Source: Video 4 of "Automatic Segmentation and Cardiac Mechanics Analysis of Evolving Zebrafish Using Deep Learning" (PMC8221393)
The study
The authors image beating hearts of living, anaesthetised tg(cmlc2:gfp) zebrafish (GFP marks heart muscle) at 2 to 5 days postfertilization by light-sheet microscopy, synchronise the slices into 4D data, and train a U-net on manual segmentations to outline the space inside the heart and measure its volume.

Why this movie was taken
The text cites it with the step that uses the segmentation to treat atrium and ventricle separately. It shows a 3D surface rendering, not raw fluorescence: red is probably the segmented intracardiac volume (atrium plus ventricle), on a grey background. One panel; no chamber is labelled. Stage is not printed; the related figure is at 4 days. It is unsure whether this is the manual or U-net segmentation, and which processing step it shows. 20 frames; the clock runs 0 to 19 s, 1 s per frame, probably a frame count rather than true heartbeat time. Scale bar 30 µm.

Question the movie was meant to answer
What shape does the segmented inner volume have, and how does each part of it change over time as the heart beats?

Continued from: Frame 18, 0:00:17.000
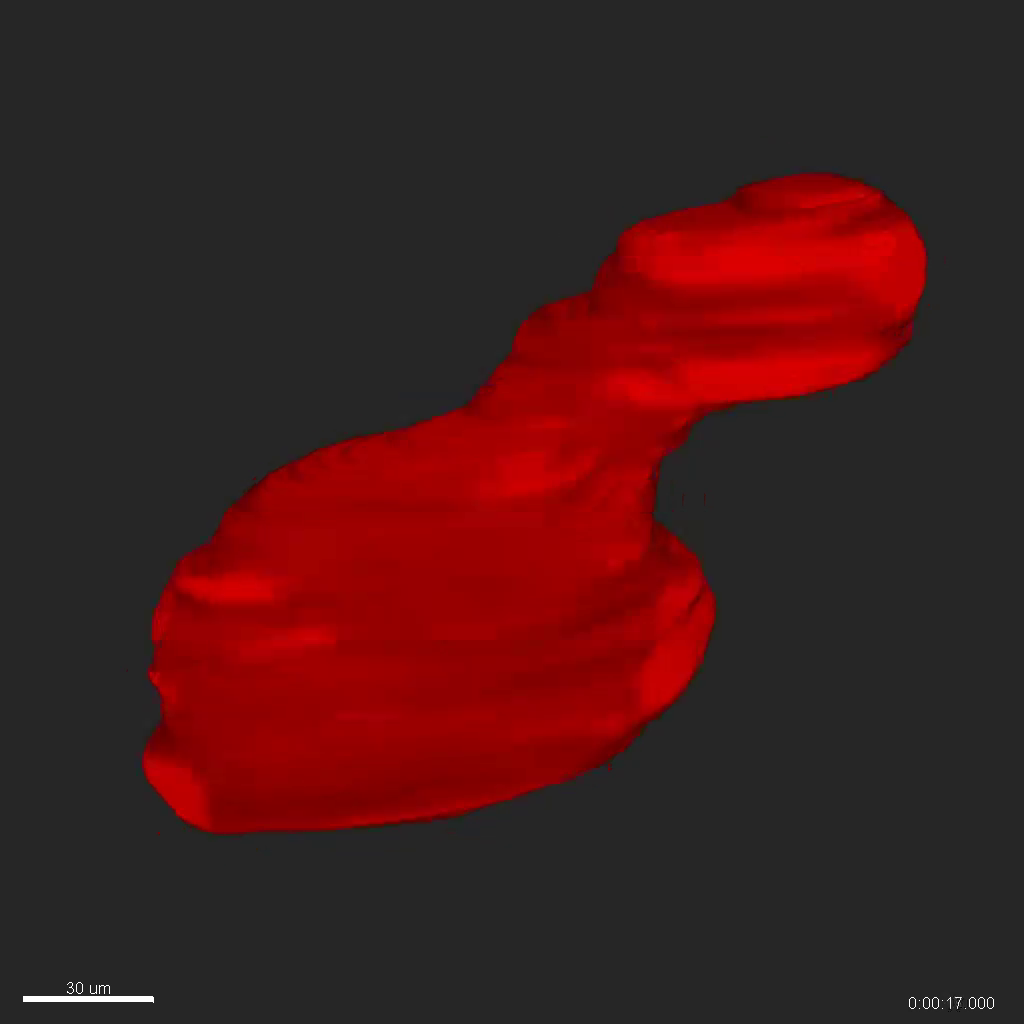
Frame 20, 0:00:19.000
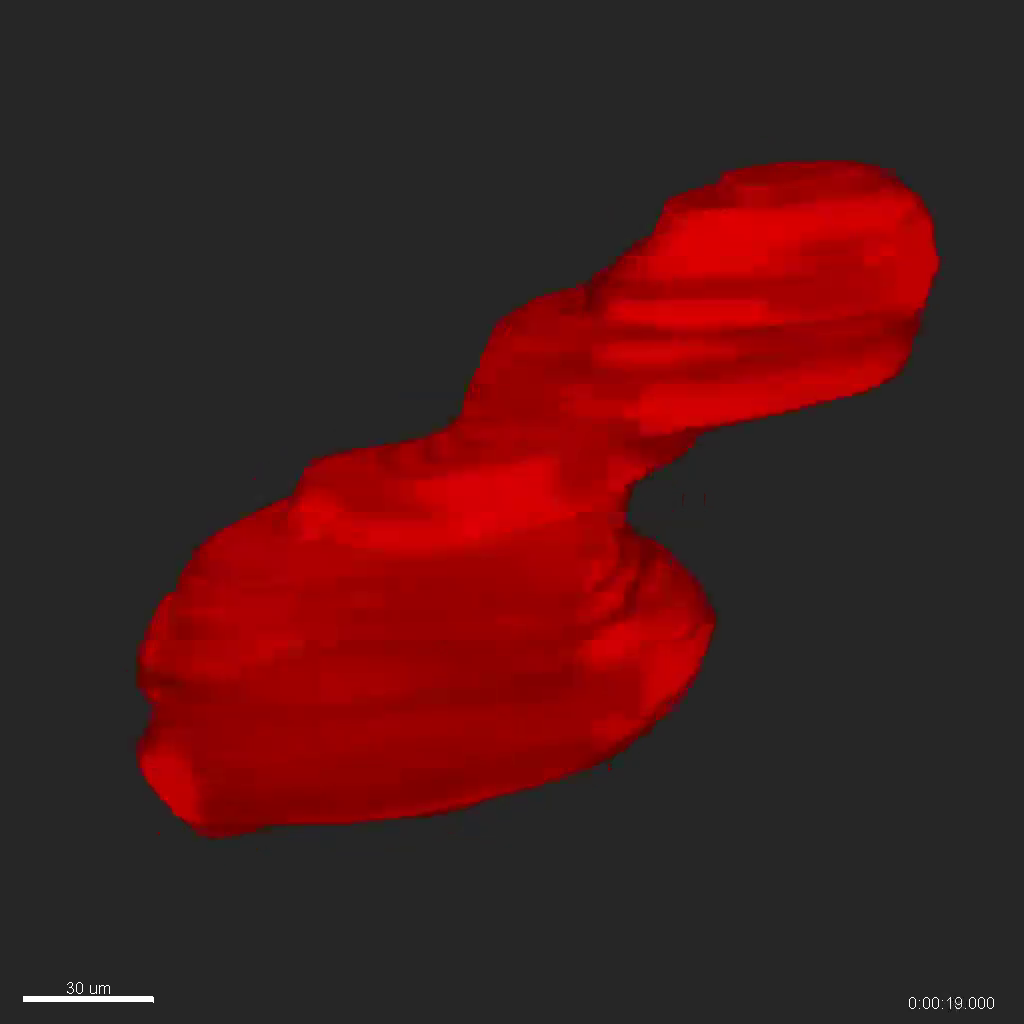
The slim, formerly flat-faced chamber starts to relax and refill while its broad neighbour keeps emptying, so the heart passes into the exchange seen at the start of the movie. The refilling lumen deepens at its far end by about 5 µm, moving outward on both sides, although its upper canal-side shoulder still draws in slightly. The broad chamber again loses lumen beside the canal: the notch deepens by about 6 µm, and by clock 19 s its upper flank has sunk into a step, partly perhaps a slice offset. Its far flank no longer draws in, so its contraction is now concentrated on the canal side.

The canal does not narrow; it stays about 40 µm wide as the slim chamber begins to fill. Early flow from a broad atrium into a slim ventricle is therefore possible. An atrium refilling from the veins while the ventricle ejects is equally possible if unresolved leaflets close a canal that still looks open. The outline now nearly matches clock 0 s, so the cycle closes; chamber identity does not.

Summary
The embryonic heart pumps by filling and contracting two chambers in turn, joined by the atrioventricular canal. This movie follows about one cycle of the probable lumen. From clock 0 to 4 s the broad chamber empties as the flat-faced one swells, mostly by 2 s through a canal about 45 µm wide; the canal then narrows to about 20 µm. From 4 to 8 s the emptied chamber relaxes and refills, mostly on its canal side, while its partner stays nearly full. From 8 to 14 s the flat-faced chamber contracts, its partner gains more volume, and the canal widens from about 30 to 45 µm. Around 16 to 17 s the broad chamber begins to empty before the other has finished. By 19 s the slim chamber is refilling and the outline nearly matches the starting state. The canal is wide during both exchanges, so its timing does not show which lobe is the atrium. Contraction is probably calcium-triggered and spreads from the inflow, but flow, valves and excitation were not seen.

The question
The movie answers this partly. The segmented volume is one continuous, two-lobed sac with a waist, and the lobes change largely out of phase. The broad lobe is a flattened, stepped remnant at 4 to 5 s and a full, rounded sac at 14 s; the other is widest around 4 to 8 s and slimmest around 16 to 17 s. Much of the change occurs beside the canal. The movie gives no volumes, and depth along the line of sight is hidden. The flat face, present from about 1 to 15 s, probably marks truncation at the stack edge. Chamber identity stays open, and the clock probably does not give true beat timing.

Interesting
First, the broad chamber's outline grows by about 70% between 4 and 8 s, before its partner clearly contracts and while the canal is only 20–30 µm wide. If it is the atrium, this is venous return. If it is the ventricle, this is early filling by relaxation, with the atrium acting as a conduit; in adult zebrafish, atrial contraction dominates ventricular filling (PMC5278526). I am sure of the sequence, not the cause; tracking red blood cells with an atrial marker would decide.

Second, the canal's waist travels about 40 µm toward the flat-faced chamber between 4 and 14 s, and about half of this comes before that chamber clearly contracts, while the broad one refills. Expansion of the relaxing chamber may therefore move the canal first, with pull from the contracting chamber continuing it. I am moderately sure; tracking cardiomyocyte nuclei would measure wall motion and strain.

Third, both lumens shrink around 16 to 17 s. This could mean overlapping contraction, or atrial backflow into the veins alongside ventricular ejection. I am unsure, because truncation and slice offsets matter; calcium imaging and full-depth volumes would test it.

